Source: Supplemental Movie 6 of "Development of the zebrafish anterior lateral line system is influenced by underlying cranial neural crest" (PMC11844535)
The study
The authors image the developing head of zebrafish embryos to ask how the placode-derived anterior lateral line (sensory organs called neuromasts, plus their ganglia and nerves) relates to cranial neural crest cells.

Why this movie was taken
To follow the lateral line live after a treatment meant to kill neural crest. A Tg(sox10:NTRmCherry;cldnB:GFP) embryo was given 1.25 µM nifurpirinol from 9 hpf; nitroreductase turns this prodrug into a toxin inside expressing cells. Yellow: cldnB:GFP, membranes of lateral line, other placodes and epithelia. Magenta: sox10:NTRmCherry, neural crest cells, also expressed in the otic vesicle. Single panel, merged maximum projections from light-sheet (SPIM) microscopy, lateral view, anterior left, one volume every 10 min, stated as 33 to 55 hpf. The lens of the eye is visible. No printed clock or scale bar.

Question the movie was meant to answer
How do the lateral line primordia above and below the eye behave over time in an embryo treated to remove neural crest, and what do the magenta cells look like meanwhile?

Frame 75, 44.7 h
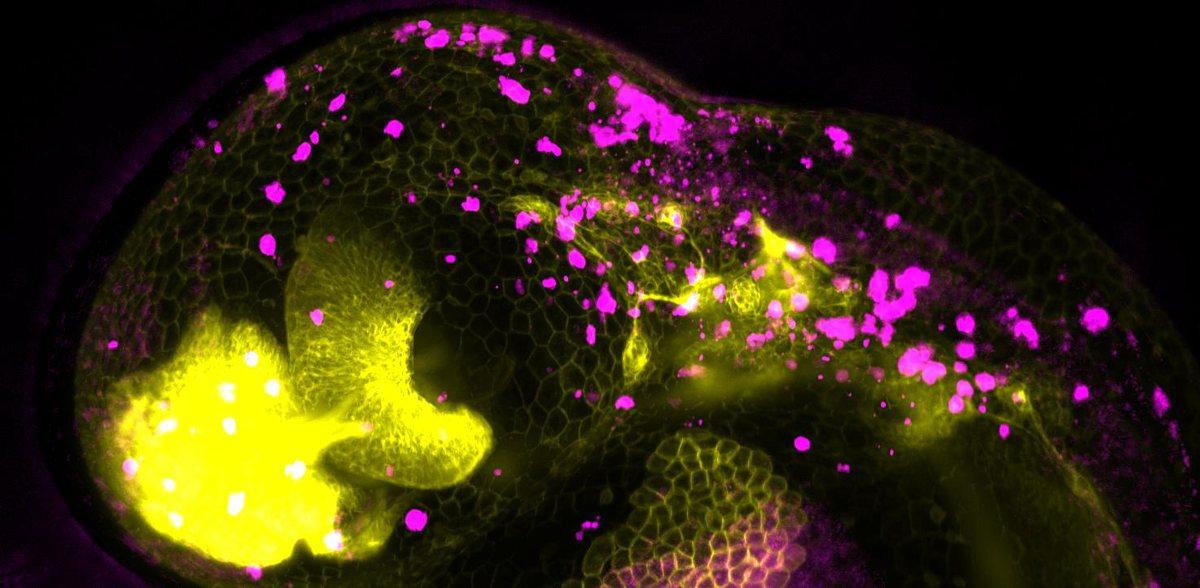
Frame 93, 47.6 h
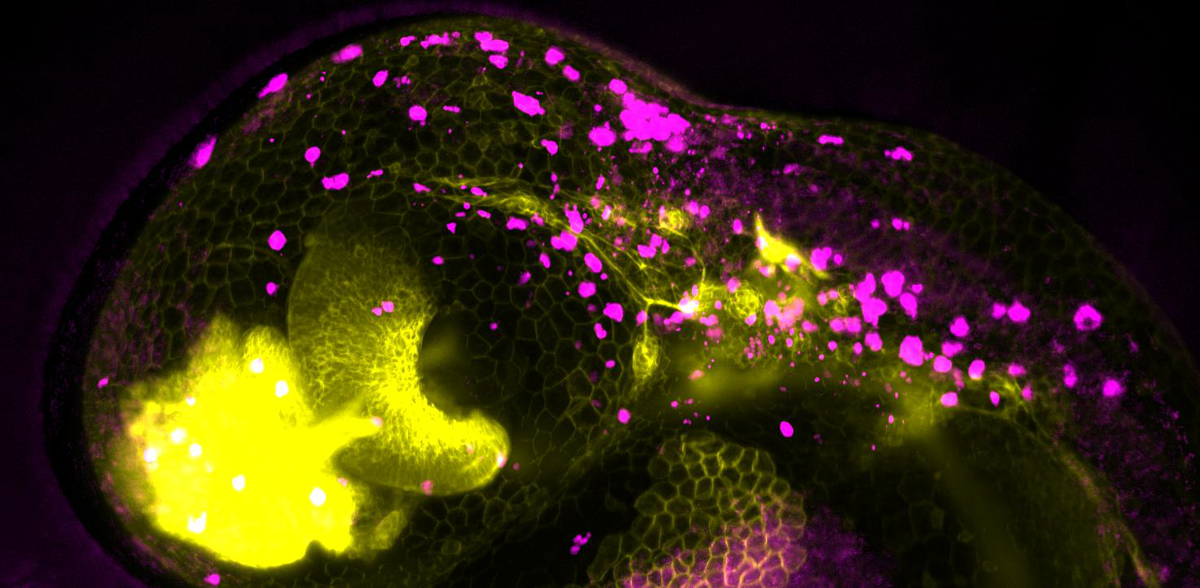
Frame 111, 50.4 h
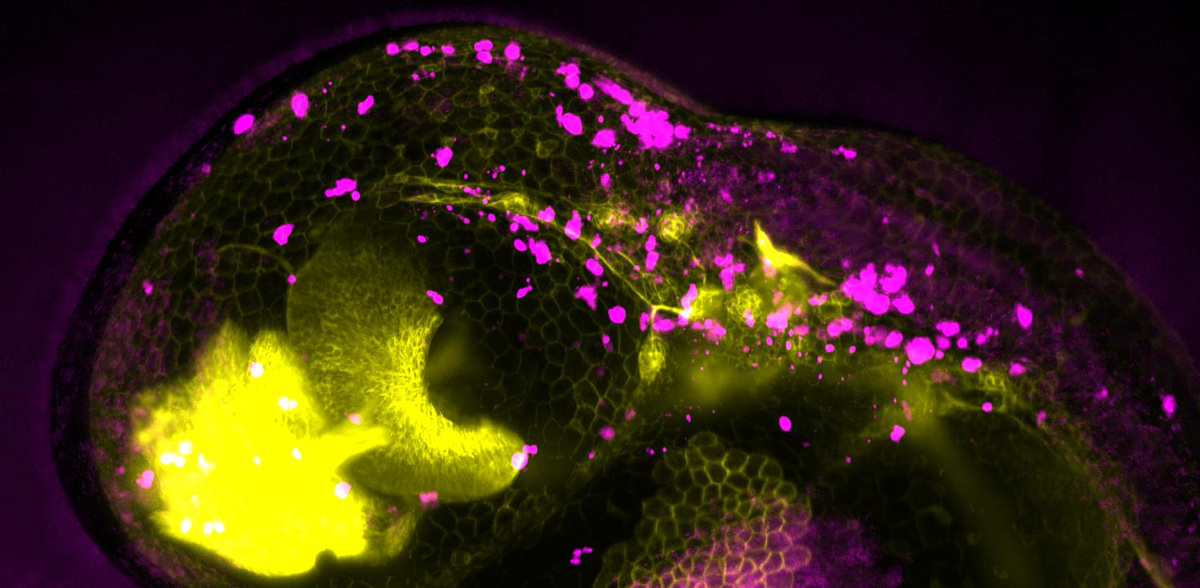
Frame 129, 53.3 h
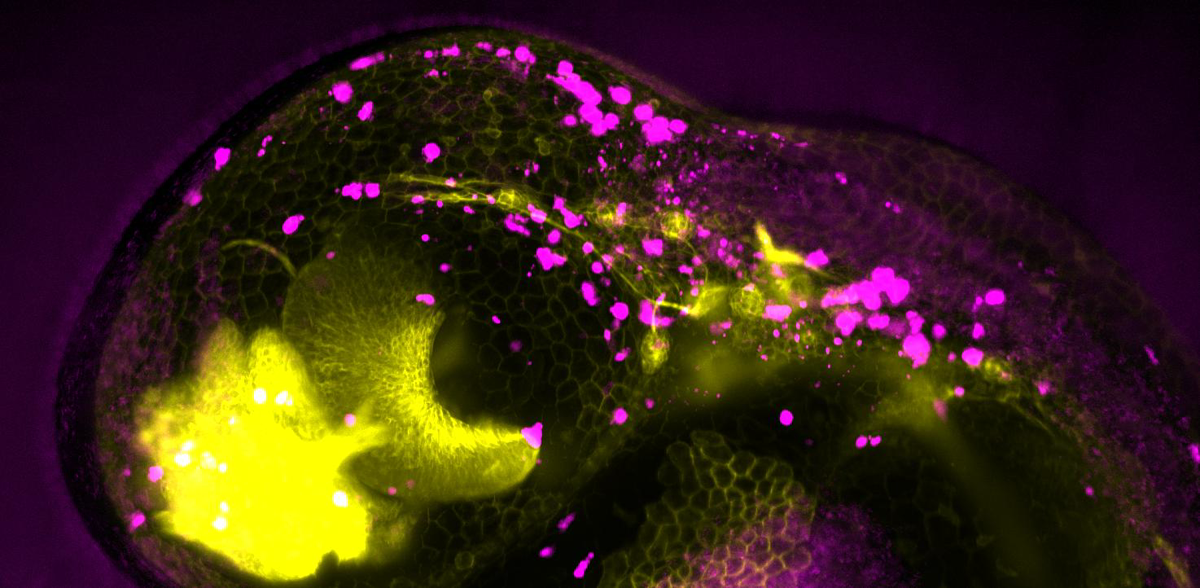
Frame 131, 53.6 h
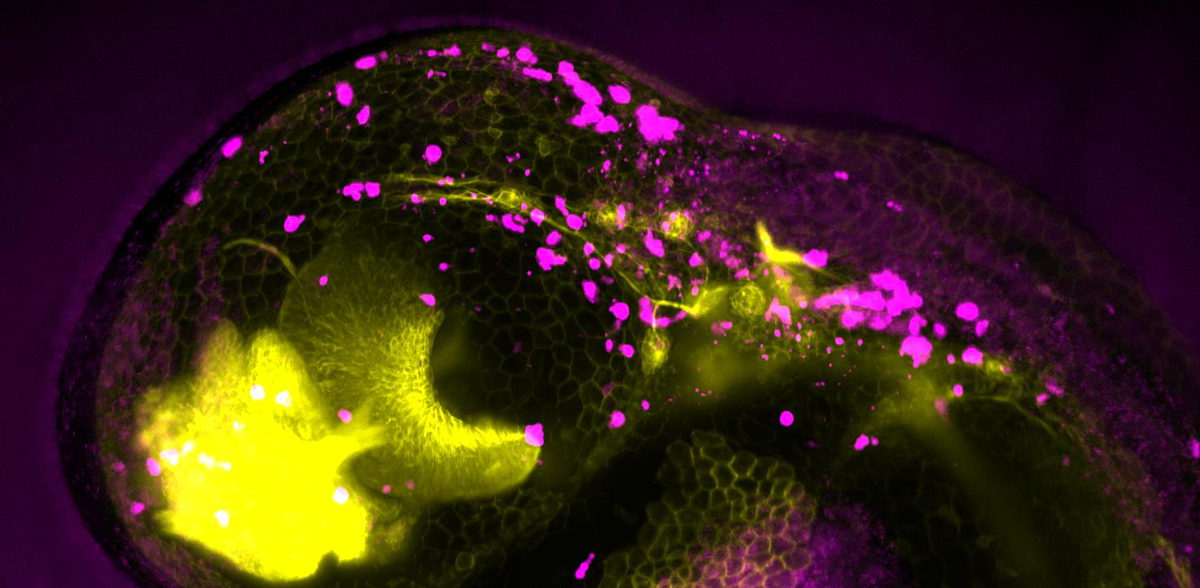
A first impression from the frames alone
An mCherry body stays docked at the tip of the eye stalk for about nine hours, then a second body joins it and one brighter body remains. Seen: from about 43.6 h a small mCherry body sits at the stalk tip in nearly every sampled close-up, while other retinal bodies keep moving. At 52.5 h a second, brighter body lies beside it, and from 53.1 h one brighter body occupies the site. Known: in zebrafish, macrophages enter the eye through the ventral fissure and hyaloid region. Inference: a debris-laden phagocyte is held at the optic stalk or nerve head, and a newcomer then takes its cargo, displaces it or merges with it in projection. No note describes this niche. Transfer between phagocytes and simple overlap cannot yet be separated.

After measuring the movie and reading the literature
A debris speck lingers at the eye stalk
In one fish embryo whose neural crest cells were poisoned, one red speck stayed near the stalk joining eye and brain for about eleven hours; a second speck came through the stalk, passed close by and moved away, and the movie does not show that they merged or exchanged material.

The tests that would settle the mechanism (macrophage label, z-stacks, faster imaging, a second treated embryo) cannot be run on this file. What follows rests on one body, one meeting and one embryo.

The long stay is real. An mCherry body comes out of the nasal retina just above the stalk at about frame 63, reaches the stalk tip by frame 68 and can be followed to the last frame, about 11.4 h. It is at the tip for only about half of that. It follows the tip as the stalk lengthens into the eye, then slides back 30 px in frames 103 to 107 and remains on the upper edge of the stalk. The lost signal in frame 132 affects the whole magenta channel.

The claim that two bodies become one fails when every frame is read. The newcomer is inside the stalk mass by frame 119, lies against the resident in projection at 123, above it at 124 and 125, stretches out at 126 and is 51 px away at 127. It is lost at 128; faint specks follow, and a bright body lies near its course at frame 133, which I cannot prove is the same one.

Cargo transfer is harder to dismiss. Afterwards the resident averages 1.31 times brighter, and it stays bright: 13 of 13 later values reach a level met by only 2 of 18 earlier ones. Fifteen of 17 other bodies did not rise that much. The newcomer dims as this happens. On the other side, brightness did not rise in the two frames after contact, the resident had earlier changed three- to four-fold with no visible partner, two other bodies rose at least as much, and the resident moved off the stalk at the same moment. Depth or scattering could do all of this, and clipping prevents an exact account. I give transfer about 12%.

Early microglial precursors enter the fish eye from about 30 hpf, pause, and spread into neural retina after 42 hpf. A debris-filled one lingering by the stalk while another passes would be ordinary in an embryo full of dying crest, but the identity is inferred; the paper calls such puncta dying crest. Transfer of dying cells between retinal glia and microglia eating microglia are already described.

No other movie can test this. Figures 1, 5 and 8 and the passages I read do not report it. Other bodies in the eye also stay long, so a special niche is not shown.

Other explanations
1. Cargo transfer, about 12%. For: newcomer falls from 20,440 to 5,791 while the resident ends brighter and stays so in 13 of 13 frames; only 2 of 17 other bodies rose as much. Against: no gain in the two frames after contact; gain appears when bodies are 31-51 px apart; the resident earlier changed 3-4-fold without a visible partner; a bright body (17,816) lies near the newcomer's course at frame 133, so its fading may be depth or covering retina. Unlabelled processes could bridge the gap.
2. Depth or focus change of the resident explains the brightening (compatible with the best explanation), about 50%. For: it shifts about 10 px off the bright stalk at frame 127. Not testable in projections.
3. Merging or replacement, under 5%. Against: two objects in frames 124-127. An identity swap in the fused frame 123 cannot be excluded.
4. Resident is a dead crest fragment, stuck or passively carried, about 35%. For: round, compact; the paper calls such puncta dying crest. Against: 30 px shift in 4 frames relative to the stalk, while whole-eye drift over frames 100-120 is about 2.6 px.
5. Special docking niche, about 10%. Against: other bodies in and around the eye also stay for 30-43 frames within similar ranges, e.g. frames 98-140 near (605,432) to (618,413) and 111-140 near (522,455) to (534,429). For: following the lengthening tip for 36 frames is not shown for another body.

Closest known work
Nearest: PMC8651297 (opened, passages): microglial precursors enter the zebrafish eye by choroid fissure and hyaloid vessels at about 30 hpf, pause between lens and retina, and enter neural retina after 42 hpf (19 at 42 hpf, 31 at 54 hpf). Same: organ, hours, pausing. Differs: labelled macrophages, untreated, pause is in the vitreous space. Left as new: one mCherry body staying by the stalk in a crest-ablated embryo.
PMC10820749 (opened, passages): dying cells handed from Mueller glia to microglia and between Mueller glia in larval zebrafish retina. Differs: labelled glia, later stage.
PMC11524473 (opened, passages): debris-laden zebrafish microglia die and are eaten by other microglia. Differs: brain, 4-5 days.
PMC13742673 (abstract opening only): optic-fissure apoptosis niche with myeloid cells in mouse retina. Differs: species, no crest ablation.
PMC4553390 (abstract opening only): microglia engulf dying spinal neurons in live zebrafish.

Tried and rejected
No repeated frames by difference threshold; eye registered for drift. Global brightening rejected (median ratio 0.94). A first script failed on import and a second returned nothing. Nearest-neighbour linking broke tracks (2,599 fragments, 89 of at least 20 frames), so persistence ranking is rough, and the 18-body brightness control holds only bodies that linking kept. The untreated movie offers no comparison. A larger body parked at the ventral-posterior retinal rim is another site and was not counted.

